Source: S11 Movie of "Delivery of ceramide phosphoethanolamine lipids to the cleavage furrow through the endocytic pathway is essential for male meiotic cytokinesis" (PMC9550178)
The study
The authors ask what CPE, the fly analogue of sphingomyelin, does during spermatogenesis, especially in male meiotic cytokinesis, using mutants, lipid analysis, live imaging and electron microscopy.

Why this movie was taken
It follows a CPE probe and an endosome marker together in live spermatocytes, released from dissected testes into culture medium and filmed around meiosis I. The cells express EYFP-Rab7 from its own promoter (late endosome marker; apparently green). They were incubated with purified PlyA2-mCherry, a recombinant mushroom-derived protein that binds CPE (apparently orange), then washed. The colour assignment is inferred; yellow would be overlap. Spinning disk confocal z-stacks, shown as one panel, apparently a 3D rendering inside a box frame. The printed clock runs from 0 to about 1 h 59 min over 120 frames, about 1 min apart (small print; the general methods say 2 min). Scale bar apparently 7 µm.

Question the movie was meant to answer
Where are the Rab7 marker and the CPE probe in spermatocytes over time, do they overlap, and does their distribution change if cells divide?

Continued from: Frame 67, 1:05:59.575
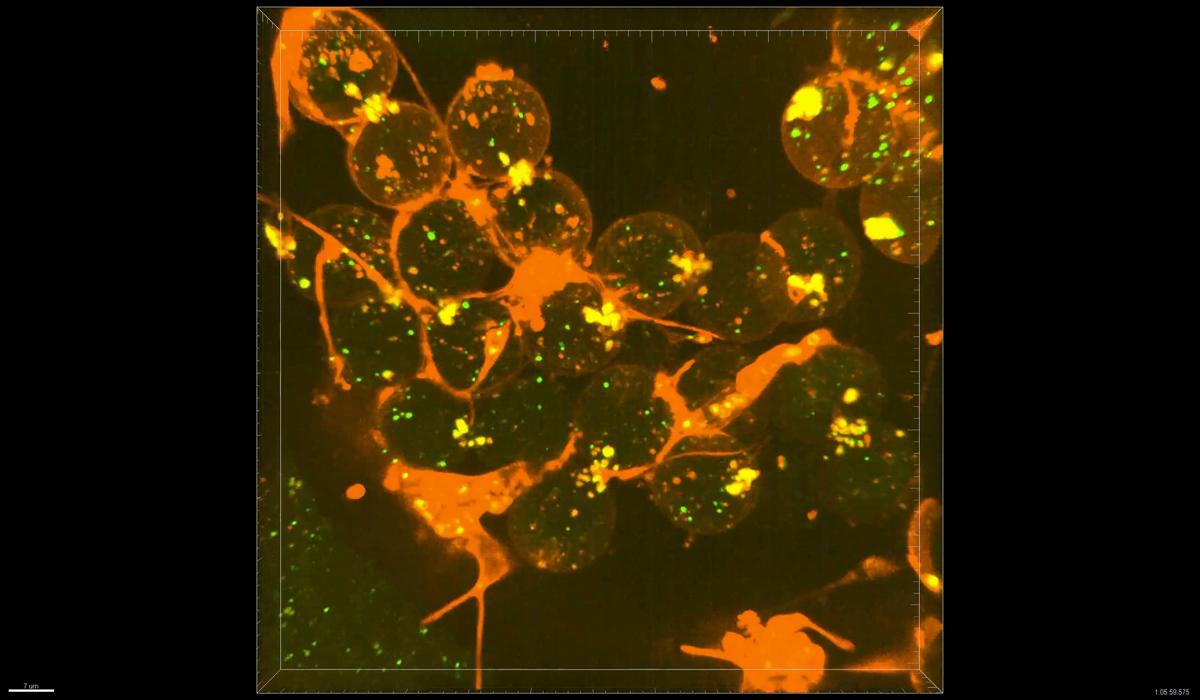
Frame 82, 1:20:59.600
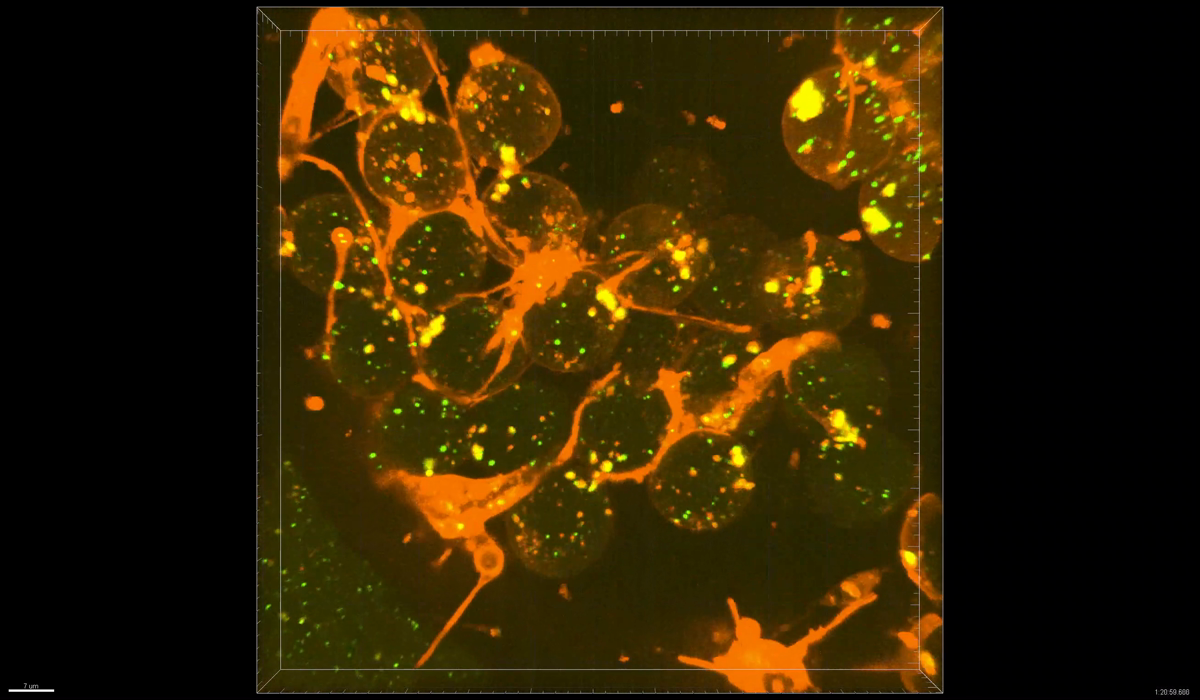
Post-cytokinesis reorganisation now dominates: the late endosomes carrying Rab7 and CPE probe are being released from the division plane, with the late dividers trailing. In the upper-right pair and its right-hand neighbour, the clumps break into separate bodies, some lying away from the junction, and the lower-side clusters thin out. In contrast, the last divider at the lower right edge tightens its rosette into a clump. This staggered cycle of gathering, packing and loosening suggests each cell's own central spindle sets the timing. In the study's control cyst, the central spindle marker Feo bundles and disappears within about 40 minutes while the myosin ring remains, so spindle loss fits this release better than loss of the ring.

The lower-left pair takes part too: its cluster loosens into a column, then scatters between the two lobes. Its notch narrows as the daughters press together but never closes, so the furrow has probably held.

The uppermost pairs largely keep their clusters, one stretching into a chain between daughters, and their probe-only vesicles stay inside. Released bodies remain double-positive, so much of the CPE-bearing endosomal pool outlasts cleavage. Its total area is falling, but bleaching and depth changes could explain that, so partial consumption cannot be excluded. Small Rab7 puncta are meanwhile becoming more numerous in the daughters.

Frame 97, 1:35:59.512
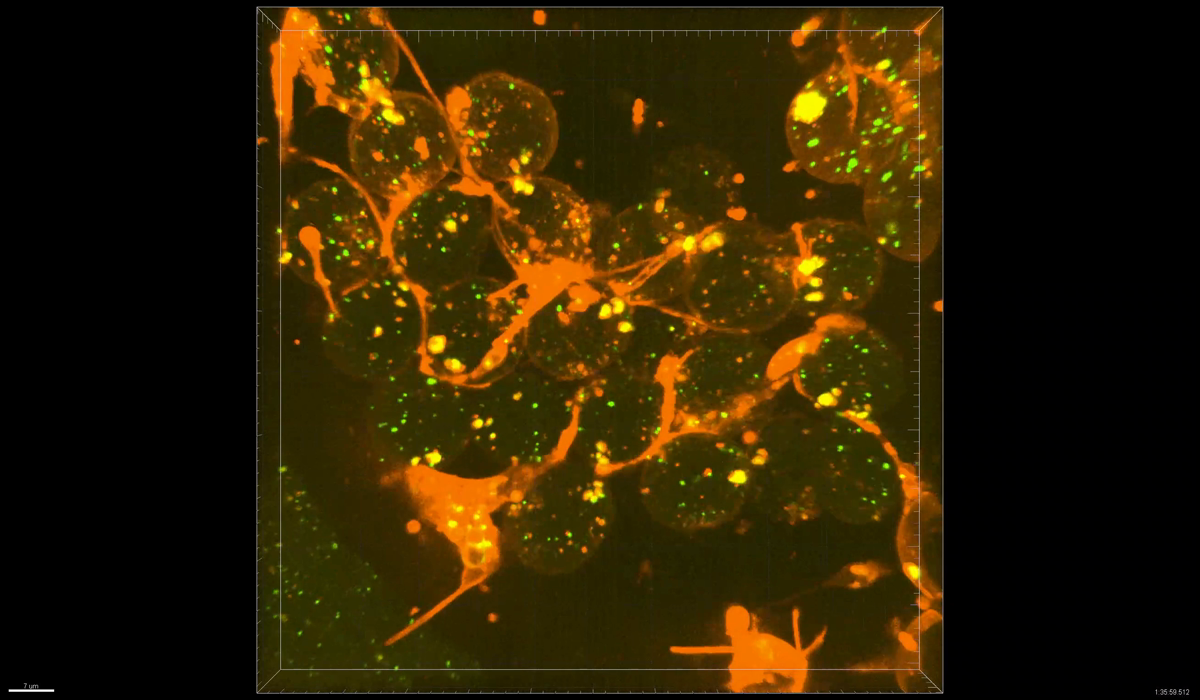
The daughters are settling after meiosis I, and the late endosomes are loosening further from the old division plane, though slowly and incompletely. In the left-centre pair, the elongated clump of Rab7 and PlyA2 double-positive bodies resolves within minutes into a few rounded bodies that drift along one daughter's edge. In the central pair, the clump becomes a small group of distinct bodies, and the last divider at the lower right edge loosens its clump too. Central spindle loss would free them in this way, while remaining near the junction suggests weak residual tethering or simply slow movement.

The uppermost pairs still hold clusters. The one on the right fluctuates and ends smaller, but depth changes could explain that. Probe-only vesicles remain inside those daughters.

The lower-left pair's notch widens again, showing that its two daughters remain distinct. No daughter shows a second-division furrow, as expected: after meiosis I, fly spermatocytes pause in interkinesis for about 54 minutes (PMC5957430). Somatic cells stay active, one stretching a process past the lower-right daughters.

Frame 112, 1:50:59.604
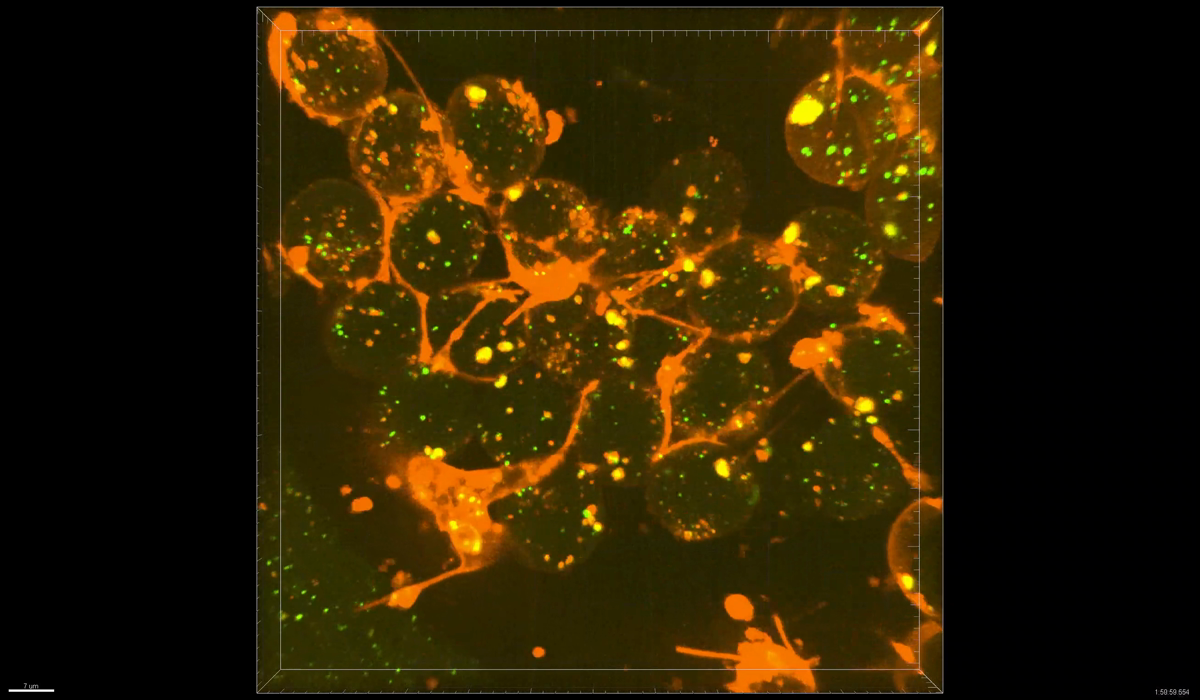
The daughters are now redistributing the late endosomes that had been held at the meiosis I division plane, so release has gone from loosening to partial sharing. In the upper-right pair, the clump separates over about ten minutes into large bodies carrying both Rab7 and PlyA2, lying in or beside different daughters. The right-hand neighbour's clump splits similarly, and two rounded bodies now sit well inside a left-centre daughter. The uppermost pairs, among the later dividers, also give up their clusters: large double-positive bodies leave the junction of one pair for a daughter's edge, and one appears deep inside a daughter of the other. The central pair still has a short chain near its junction. Loss of spindle tethers followed by ordinary endosome motility would explain this uneven timing.

Small probe-rich vesicles form a persistent patch in the lower central daughter, and similar groups lie in some neighbours. They may be collecting near a centrosome or reassembling Golgi, both unlabelled.

No daughter has begun a second furrow. The central somatic cell withdraws its thick process, leaving thinner branches. The lower-left pair stays separated by a clear notch.

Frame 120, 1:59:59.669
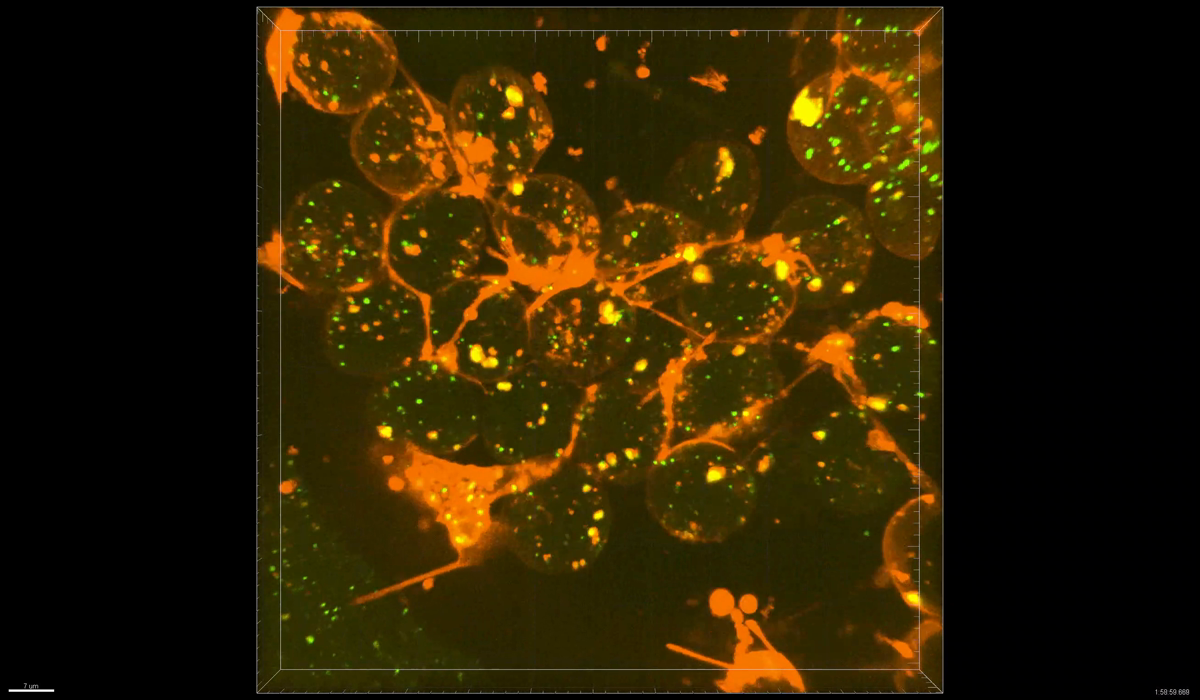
The daughters end the movie before any second cytokinesis, with Rab7 late endosomes carrying the CPE probe moving as individual bodies and regrouping locally. In the upper-right group, two to three of them move in and beside a daughter, touching and parting, and one left-centre daughter keeps a similar group. This looks like ordinary endosome motility, perhaps with tethering or fusion. Release remains incomplete: the central pair retains a compact clump near its junction.

In the lower central daughter, the patch of small probe-rich vesicles spreads through more of the cell within minutes, which weakens my suggestion of stable collection at a centrosome or Golgi. Somatic cells remain motile, one briefly extending and withdrawing a thick spike.

No daughter has furrowed again, so second-division cytokinesis is not captured. Interkinesis lasts about 54 minutes in fly spermatocytes (PMC5957430), so the earliest daughters may already be entering meiosis II, which these markers would not show. Across the movie, double-positive endosomes gathered at the division plane, then slowly dispersed, still carrying both markers. That supports CPE-bearing late endosomes being recruited during cytokinesis, but not proof that they supplied furrow membrane.

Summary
Linked primary spermatocytes sort their endosomes as they pass through meiosis I. At 0:00 the cells are round, with Rab7/PlyA2 double-positive bodies scattered among single-marker puncta, consistent with endocytosed CPE reaching late endosomes. By about 0:23 the cells elongate, probably in anaphase, and the first furrows by 0:29. The rest follow over roughly 35 minutes, the uppermost and right-edge cells last. In each clearly dividing cell, double-positive bodies gather at the division plane, often first as a row or short rods, then as a compact clump (0:37 to 1:06). Central spindle microtubules, unlabelled here, probably capture and bundle them. Large probe-only vesicles mostly stay in the daughters, and the number of separate Rab7 spots halves by 0:50, partly through clumping, then partly recovers. From about 1:06 the clumps loosen, and by 1:50 some double-positive bodies lie well inside daughters, though release is incomplete at 1:59. No second cytokinesis occurs. Motile cells, probably somatic, remodel processes around the cyst throughout.

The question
The movie answers the localisation question clearly. Before division, Rab7 and the CPE probe overlap mainly in large scattered bodies, while many smaller puncta carry one marker (0:00). The distribution changes with division: double-positive bodies reach the first furrow at 0:29, form clumps between most daughter pairs at 0:51, are loosening at 1:20 and are partly dispersed at 1:59. Overlap is therefore substantial but incomplete, and it persists through redistribution. A neighbouring group that never divides keeps its Rab7 puncta scattered, so the gathering belongs to division. The projected view can exaggerate overlap, but bodies moving together support shared compartments. The movie answers only partly what this does: it shows no membrane fusion or delivery. Double-positive signal hardly falls during ingression and declines later, when bleaching could explain it. In the companion rab7 mutant movie, the probe stays mainly at the surface and no comparable midzone clumps form, yet cells still furrow, so the clumps are not needed to begin ingression.

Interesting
1. Large probe-only vesicles stay in the uppermost daughters while double-positive bodies gather (0:51). Rab7 compartments may carry the adaptor for midzone transport. I am fairly sure of the selectivity, but not of the mechanism. Depleting candidate kinesins and dyneins, with labelled tubulin and Rab7, would test it.

2. The lower-left cell lines up its endosomes while its furrow is only a shallow notch (about 0:33), whereas the uppermost cells form a waist before theirs gather (0:45). Gathering and ingression may be driven separately. My confidence is moderate, because somatic sheets hide one side of the lower-left furrow. Blocking the actomyosin ring while imaging myosin and plasma membrane would separate the two processes.

3. Clumps persist for roughly 40 minutes, similar to the life of the Feo-labelled central spindle in the study's control cyst, where the myosin ring lasts longer. Spindle loss may therefore release the endosomes. The match is between different cysts, so it is suggestive only. Imaging Feo and Rab7 together, or depolymerising microtubules after clumps form, would test it.

